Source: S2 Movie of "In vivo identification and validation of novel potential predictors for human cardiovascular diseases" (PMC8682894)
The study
The authors use CRISPR/Cas9 (heiCas9 mRNA plus a guide RNA, injected at the one-cell stage) to disrupt medaka (Oryzias latipes) counterparts of human genes linked to heart traits in genome-wide association studies, and examine the hearts of the injected embryos themselves (F0 "crispants").

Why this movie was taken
It allows direct viewing of the heart in embryos targeted for scn4ab, the medaka match for human SCN5A, a cardiac gene associated with the QRS interval. Two live embryos, 9 days post fertilization, are shown side by side: left, a control injected with GFP mRNA only (mock); right, an scn4ab crispant. Both were filmed on a stereomicroscope in bright field, so colours are natural and no fluorescent marker is shown; GFP mRNA served only as an injection tracer. The fish heart has two chambers, an atrium and a ventricle. There are no labels, clock or scale bar in the supplied frames; frame rate, scale and temperature are not stated for this movie.

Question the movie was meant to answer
How does the heart beat in an scn4ab crispant compared with a mock-injected control?

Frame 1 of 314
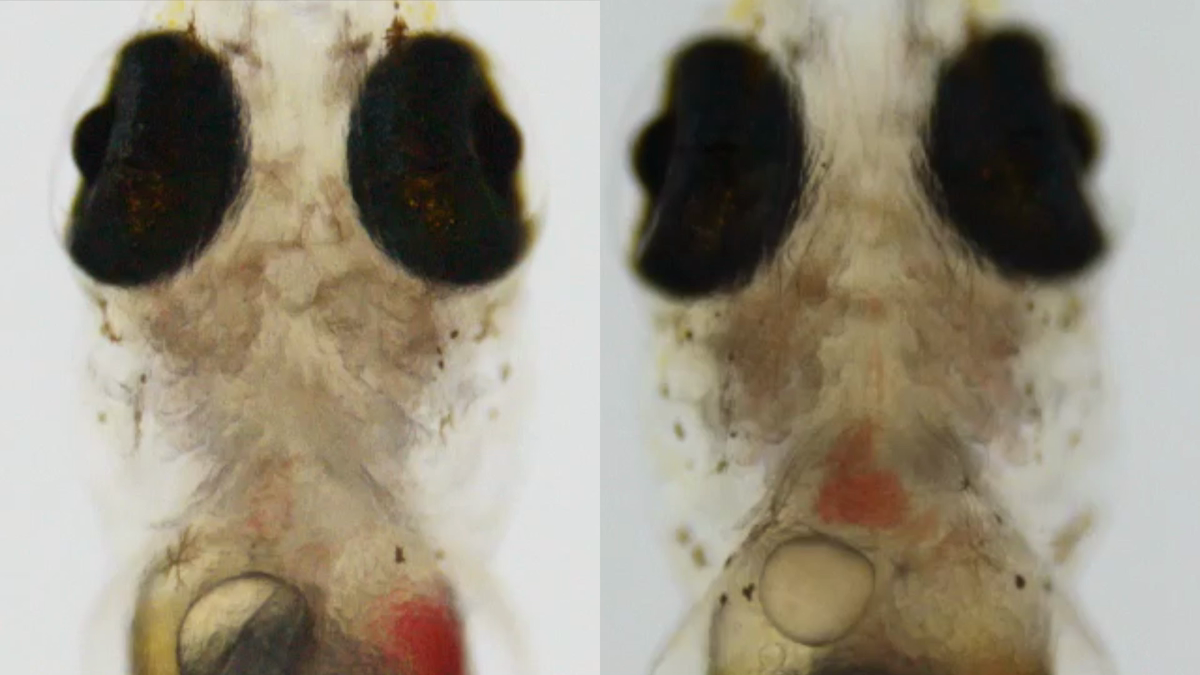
The system is the embryonic fish heart, a two-chambered pump lying in the ventral midline between the gill region and the yolk remnant with its oil droplet. Venous blood enters the atrium, which fills the ventricle, which ejects forward through the outflow tract toward the gills. In vertebrate hearts generally, pacemaker cells at the venous inlet start each beat. Voltage-gated sodium channels, the family scn4ab belongs to, carry the fast inward current that spreads excitation through working muscle, and calcium entry then drives contraction. In trout, scn4 genes supply most of the heart's sodium channel transcripts (PMC7895799). Disrupting the channel might therefore slow or block conduction, or uncouple the ventricle from the atrium. As an F0 crispant, the embryo is probably a mosaic of edited and unedited cells.

Haemoglobin makes blood visible through the transparent body wall. The control's heart holds only a faint midline blush, from a chamber whose phase a single frame cannot tell, while a dense blood pool lies at one flank, probably in a vein or a vascular organ. The crispant's heart holds much more blood, in a broad posterior part with a narrower extension toward the gills, so at least one chamber is well filled. Thin, faint streaks of blood also mark its outflow tract, perhaps left from an earlier ejection. The two beats are not synchronised, so the difference may be only phase; rhythm and defect cannot yet be judged.

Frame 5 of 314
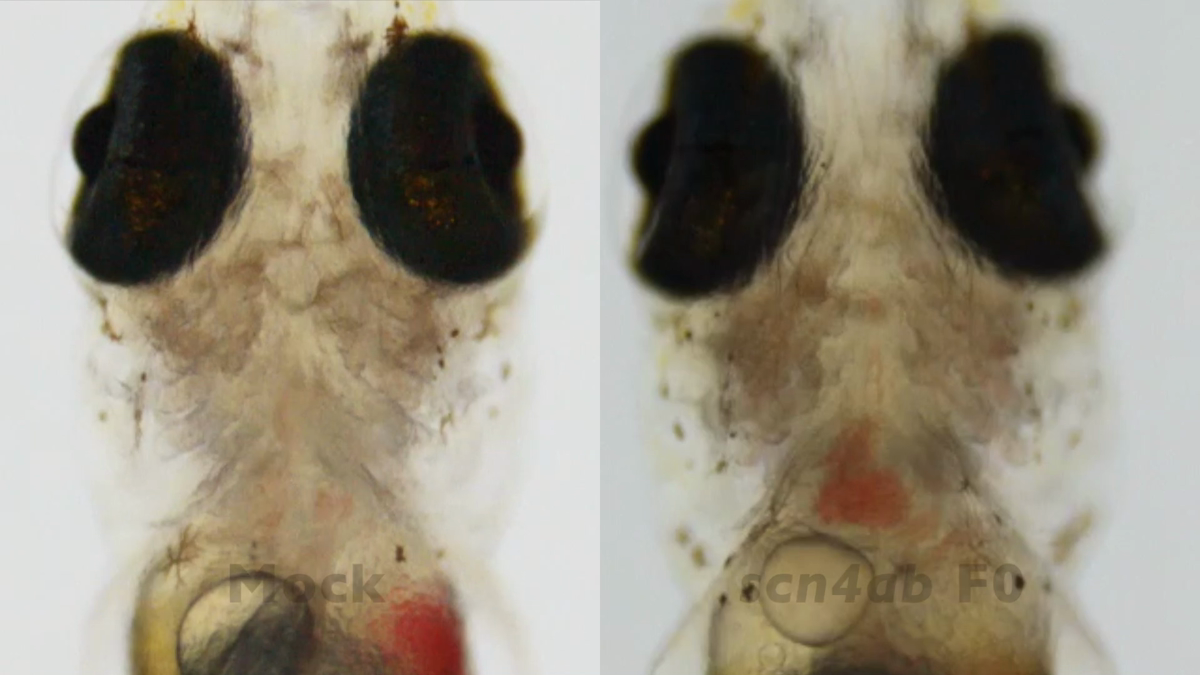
The control heart is passing blood from one chamber toward the gills while a second chamber fills, the alternation expected of a coordinated two-chambered pump. The blush in the chamber near the midline fades and spreads out, a separate patch strengthens beside it, and a thin streak of blood appears farther forward, in line with the ventral aorta. The simplest reading is ventricular ejection with the atrium refilling, although the chamber identities are inferred from the direction of flow. The first blush was therefore probably a filled ventricle about to eject.

Over the same interval, the crispant's blood pool keeps its broad base, its forward extension and its density, so no ejection is visible. The thin streaks of blood in its outflow tract persist but weaken slightly, which suggests the run-off of a stroke that ended before the movie began. A ventricle that fails to be excited would look like this, as would a long diastolic pause or a slow beat. The interval covers only part of one control cycle, too little to call it arrest.

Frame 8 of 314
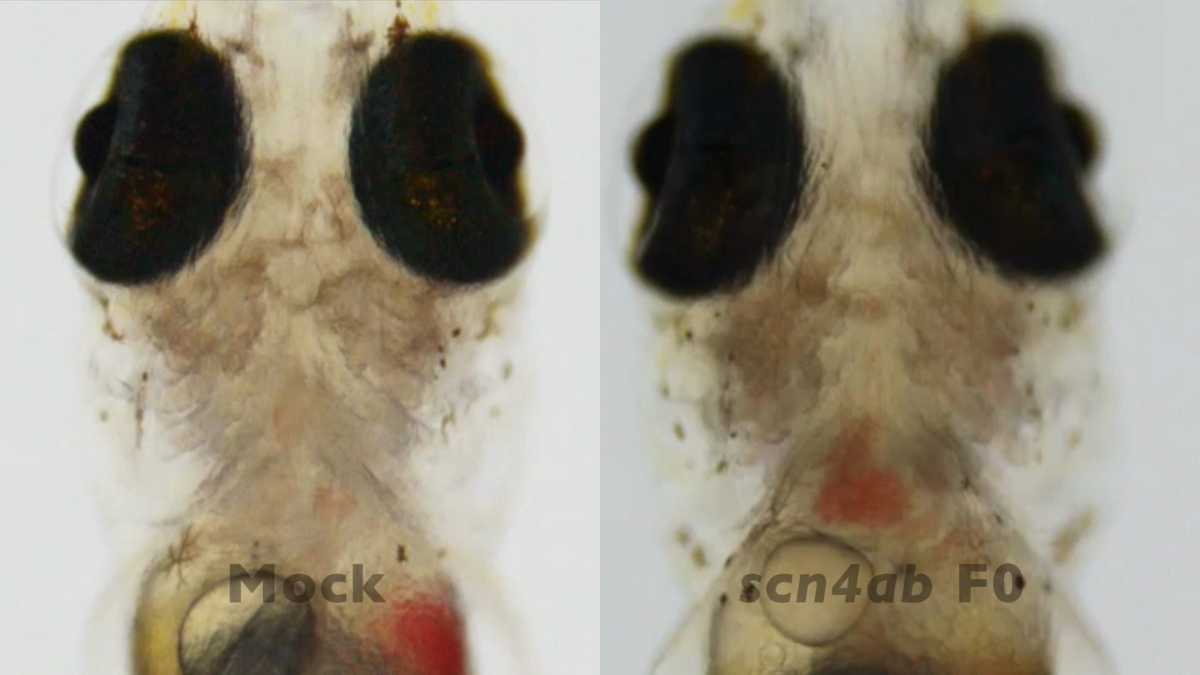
The control ventricle is still ejecting but nearing the end of its stroke. The midline blush has weakened further without quite reaching its palest state, while the blood forward of it has broadened from a streak into a soft oval in line with the outflow tract. In teleosts, the elastic bulbus arteriosus swells with each stroke and then releases blood steadily toward the gills, and the oval may be that reservoir or the base of the ventral aorta. The neighbouring patch, taken to be the atrium, gains blood as the ventricle empties, so venous return is already preparing the next beat.

The crispant's blood pool keeps its outline and density while the control passes through most of a stroke, and no ventricular contraction is visible. The last streaks of blood in its outflow tract fade, as expected if an earlier ejection is running off, and a faint trace of blood begins to appear in the region beside the pool. A ventricular pause longer than one control ejection could still be a slow rhythm rather than arrest.

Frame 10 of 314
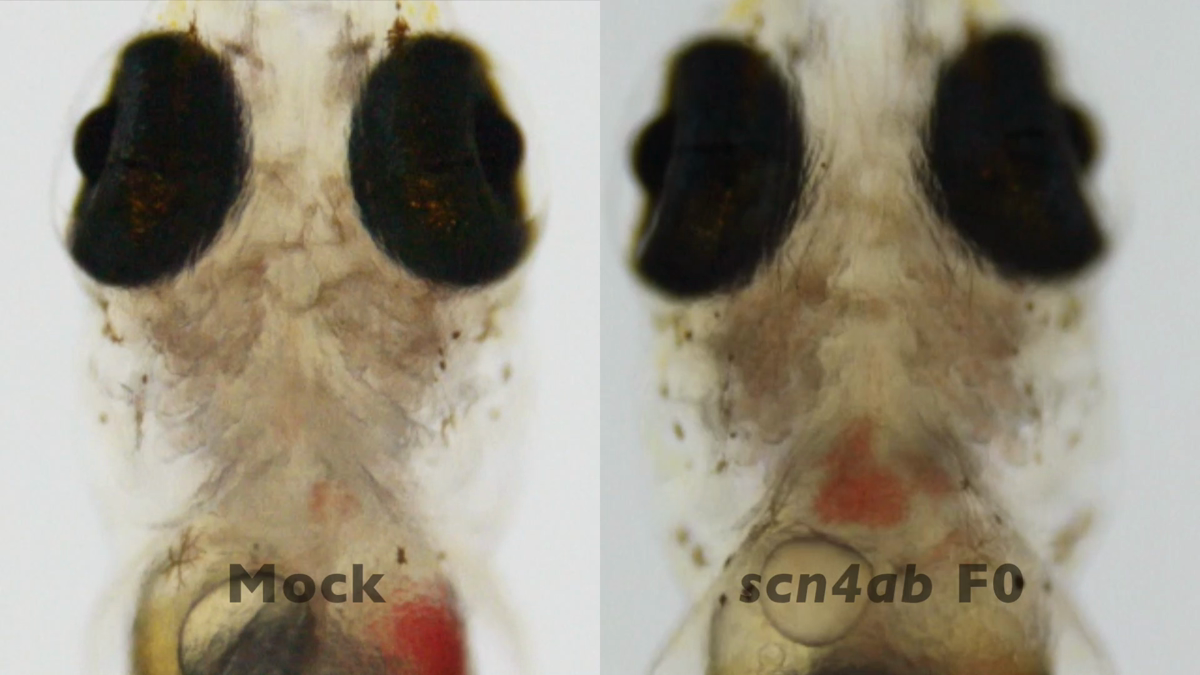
The control's outflow reservoir is now draining as the ventricle finishes emptying and its atrium goes on filling. The soft oval of blood in the outflow tract holds at first, then thins along the midline toward the gills. This supports the reading of a bulbus or ventral aorta that recoils as ventricular ejection ends. The patch taken as the atrium spreads and deepens slightly, probably with venous return, and the midline ventricle reaches its palest state, so the next ventricular filling has not visibly begun.

The crispant's heart shows its first clear change: blood fills a small region beside the main pool, where only a greyish shadow with a faint trace lay before. At the same moment a patch of blood behind it, toward the venous inlet, pales. The venous inlet, probably the sinus venosus, therefore appears to empty into the atrium, and the large, persistently full pool is then the ventricle. The pool barely changes, so backflow from it is unlikely. Circulation has not stopped completely, but atrial filling alone does not show that either main chamber is contracting.

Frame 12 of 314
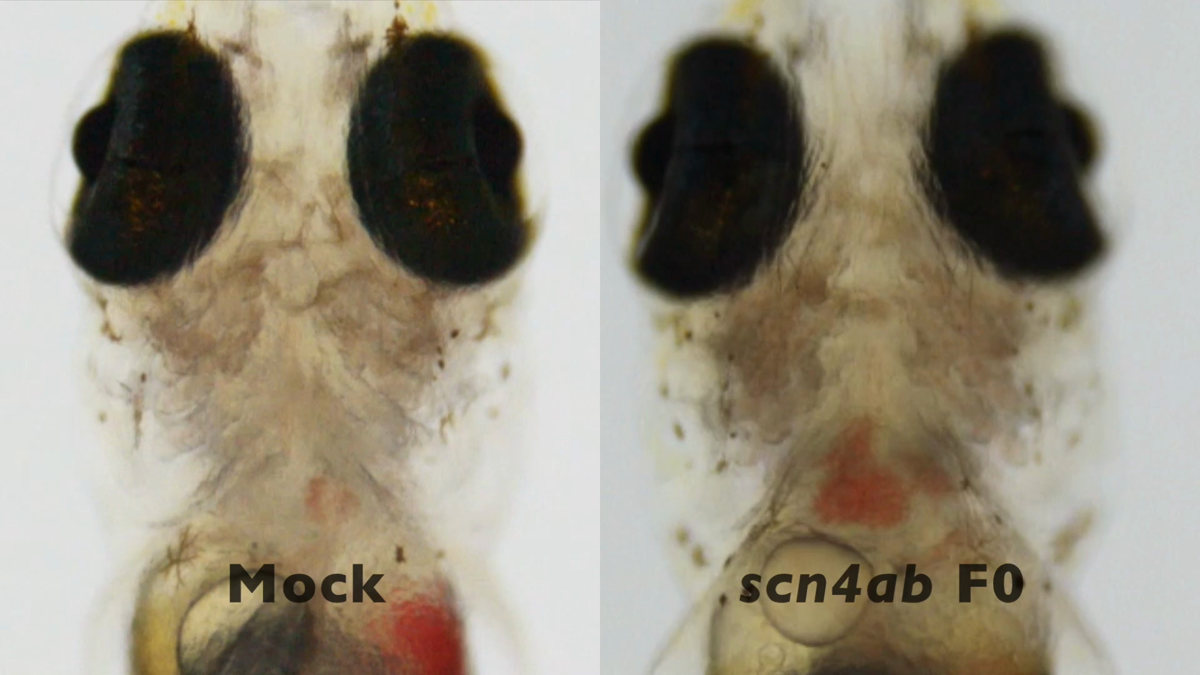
The control heart is in the quiet part of its cycle, between one ejection and the next visible ventricular filling. The last faint blood in its outflow tract fades almost completely from the midline, completing the run-off toward the gills that began after ejection. The patch taken as the atrium still gains a little blood, so venous return continues. The ventricle beside it remains pale, so atrial contraction has not visibly pushed blood forward. The patch's identity still rests on the order of flow and will be tested when it empties.

In the crispant, atrium and ventricle both hold blood, but nothing can be said about their movement here: that side of the movie repeats a single image across these frames, so its stillness is not evidence of a pause or of failed excitation.

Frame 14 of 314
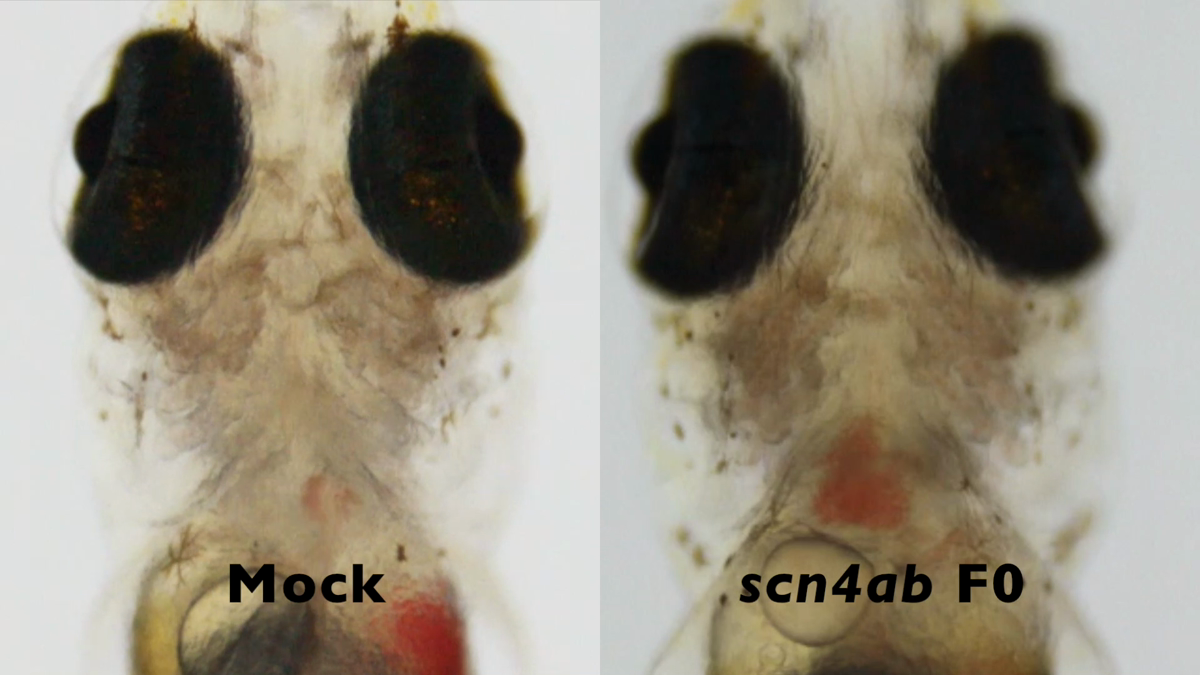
The crispant's atrium contracts and pushes blood into the ventricle, the first sign of a beat in this heart. The small region beside the main pool, which held blood a moment ago, fades to a faint bridge leading into the pool, and the pool itself widens slightly, its projected area growing by about 8%. Pacemaker activity, atrial contraction and flow across the atrioventricular canal therefore all persist, and the large pool, taken as the ventricle, still has room to fill. No ejection toward the gills follows yet. A ventricle that receives atrial blood but does not answer would suggest blocked conduction, but normal atrioventricular delay could still explain so short a wait.

The control's presumed atrium goes on filling. Its blood gathers in a denser rim around a paler centre, while the ventricle stays pale and atrial emptying has not begun.

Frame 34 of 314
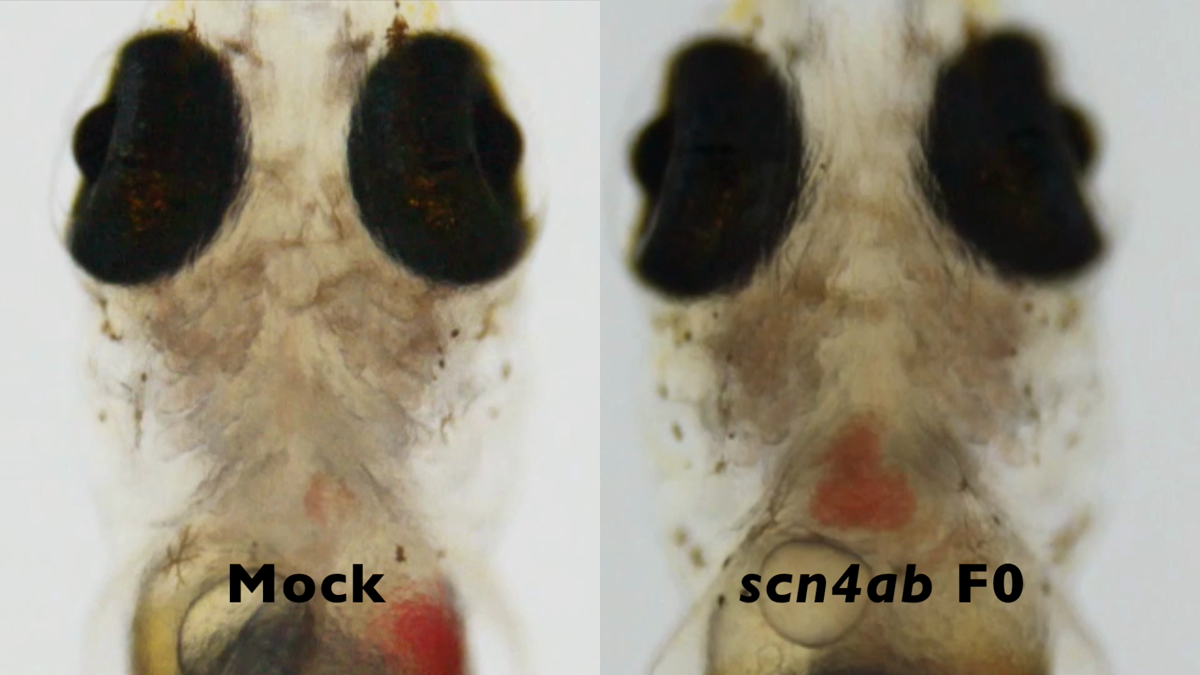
The control heart completes the rest of a beat and confirms its chamber identities. The patch taken as the atrium empties as blood appears in the midline ventricle. The ventricle then fades while blood enters the outflow tract ahead of it and the atrium refills, and by the end the outflow is thinning again. The control is back near the phase it was in about one cycle earlier, so each atrial beat seen so far is followed by ejection.

The crispant's atrium fills and empties a second time, about 15 to 18 frames after its first beat, and the ventricle grows again as it does so. Its projected area is now about a third larger than at the start of the movie, so atrial beats are filling it progressively. No ejection follows the earlier atrial contraction, so an ordinary atrioventricular delay now looks unlikely. Atrioventricular block fits, with reduced sodium current probably leaving the impulse too weak to excite the ventricle. Ventricular muscle that is excited but cannot contract would look the same, and a slow, intermittent ventricular beat remains possible.

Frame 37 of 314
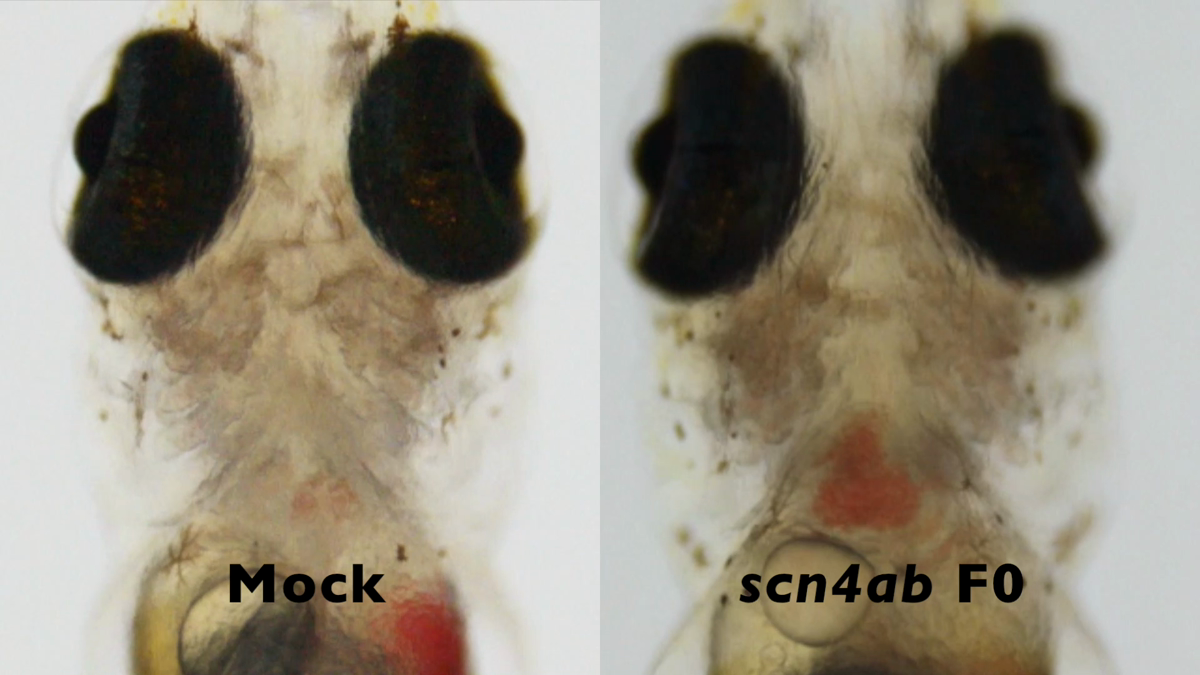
The control heart is in the pause between ejection and the next ventricular filling, repeating the phase seen one cycle earlier. Its outflow tract has nearly cleared toward the gills, while the atrium still holds blood. That blood spreads slightly and thins at the centre, leaving a denser rim on one side. This probably reflects redistribution as the atrial wall relaxes or begins to contract, but the midline ventricle shows no clear filling yet.

The crispant's atrium begins to refill: a trace of blood returns to the greyish region beside the ventricle. The ventricle keeps almost the same size and density, and no blood advances beyond its forward extension. It is therefore resting between atrial contributions, neither ejecting nor visibly gaining much blood. This short interval adds no new evidence to separate conduction block from failed contraction.

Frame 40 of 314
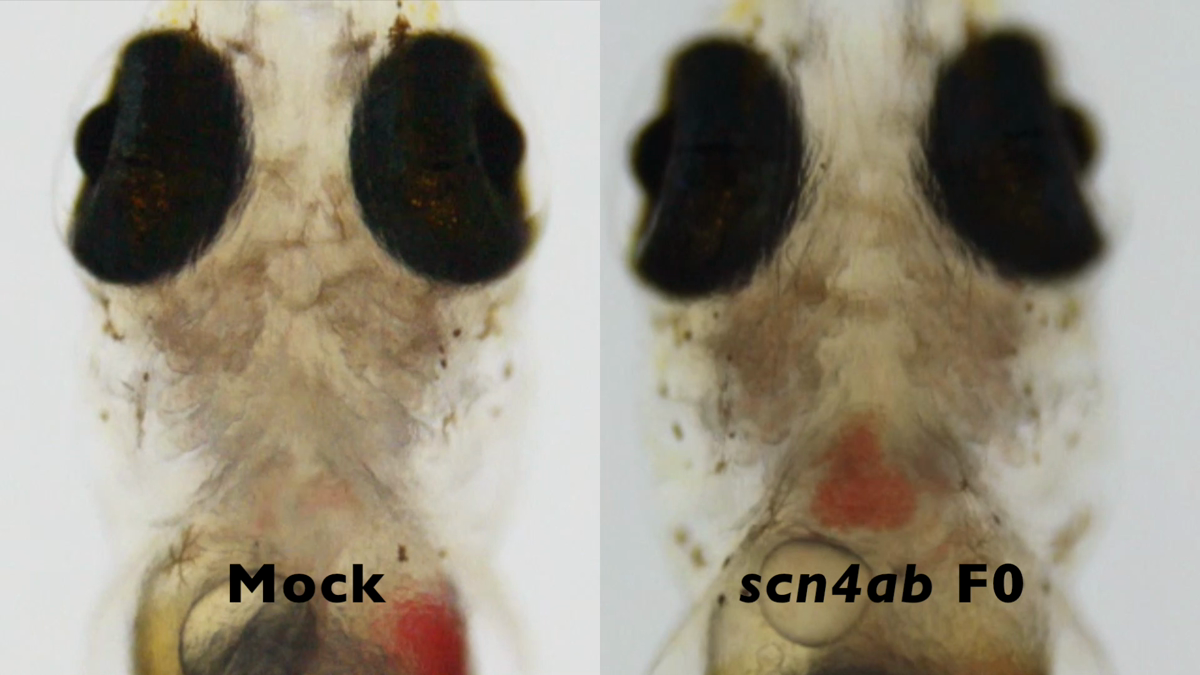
The control atrium is now contracting and beginning to fill the ventricle, so the pause after the last ejection is over. The blood held in the atrium narrows into a paler band as a blush appears across the midline, where the ventricle filled in the previous cycle. Most of this shift happens in one quick step midway through the interval, as expected when excitation spreads rapidly through the atrial muscle. Most of the atrial blood has still to cross. The outflow tract stays clear, so ventricular ejection has not yet begun.

The crispant's atrium goes on refilling, with a little more blood in the region beside the ventricle. Its ventricle remains well filled and of almost unchanged size, with no blood advancing toward the gills. Its base draws back slightly from the atrial side, probably making way for the swelling atrium. The crispant is again in late atrial filling, before the next atrial beat.

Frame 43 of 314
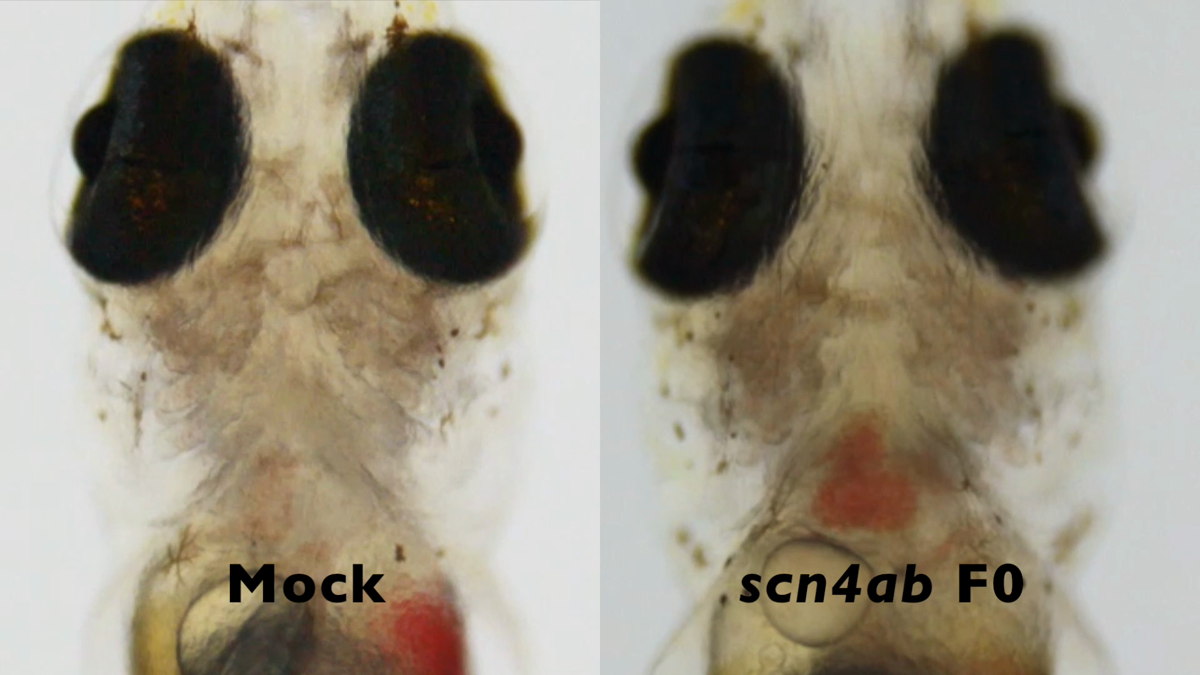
The control atrium finishes emptying and the ventricle fills, completing the transfer that had just begun. The band of blood beside the midline disappears almost at once, while the midline blush deepens and lengthens toward the gills, then holds nearly steady. This order matches the previous cycle, so each atrial beat seen so far has been followed by ventricular filling. A faint patch of blood also appears behind the emptied atrium, probably venous return collecting at its inlet, although slight backflow during contraction could look the same. No clear blush has entered the outflow tract, so ejection has not visibly started.

The crispant's atrium reaches its fullest state of this cycle, holding blood that lies against the ventricle, while the patch at its venous inlet pales as if emptying into it. The ventricle keeps its size and density, and its margin indents on the atrial side, giving a waist beside the filled atrium. No blood leaves toward the gills, so the ventricle is not pumping effectively here.

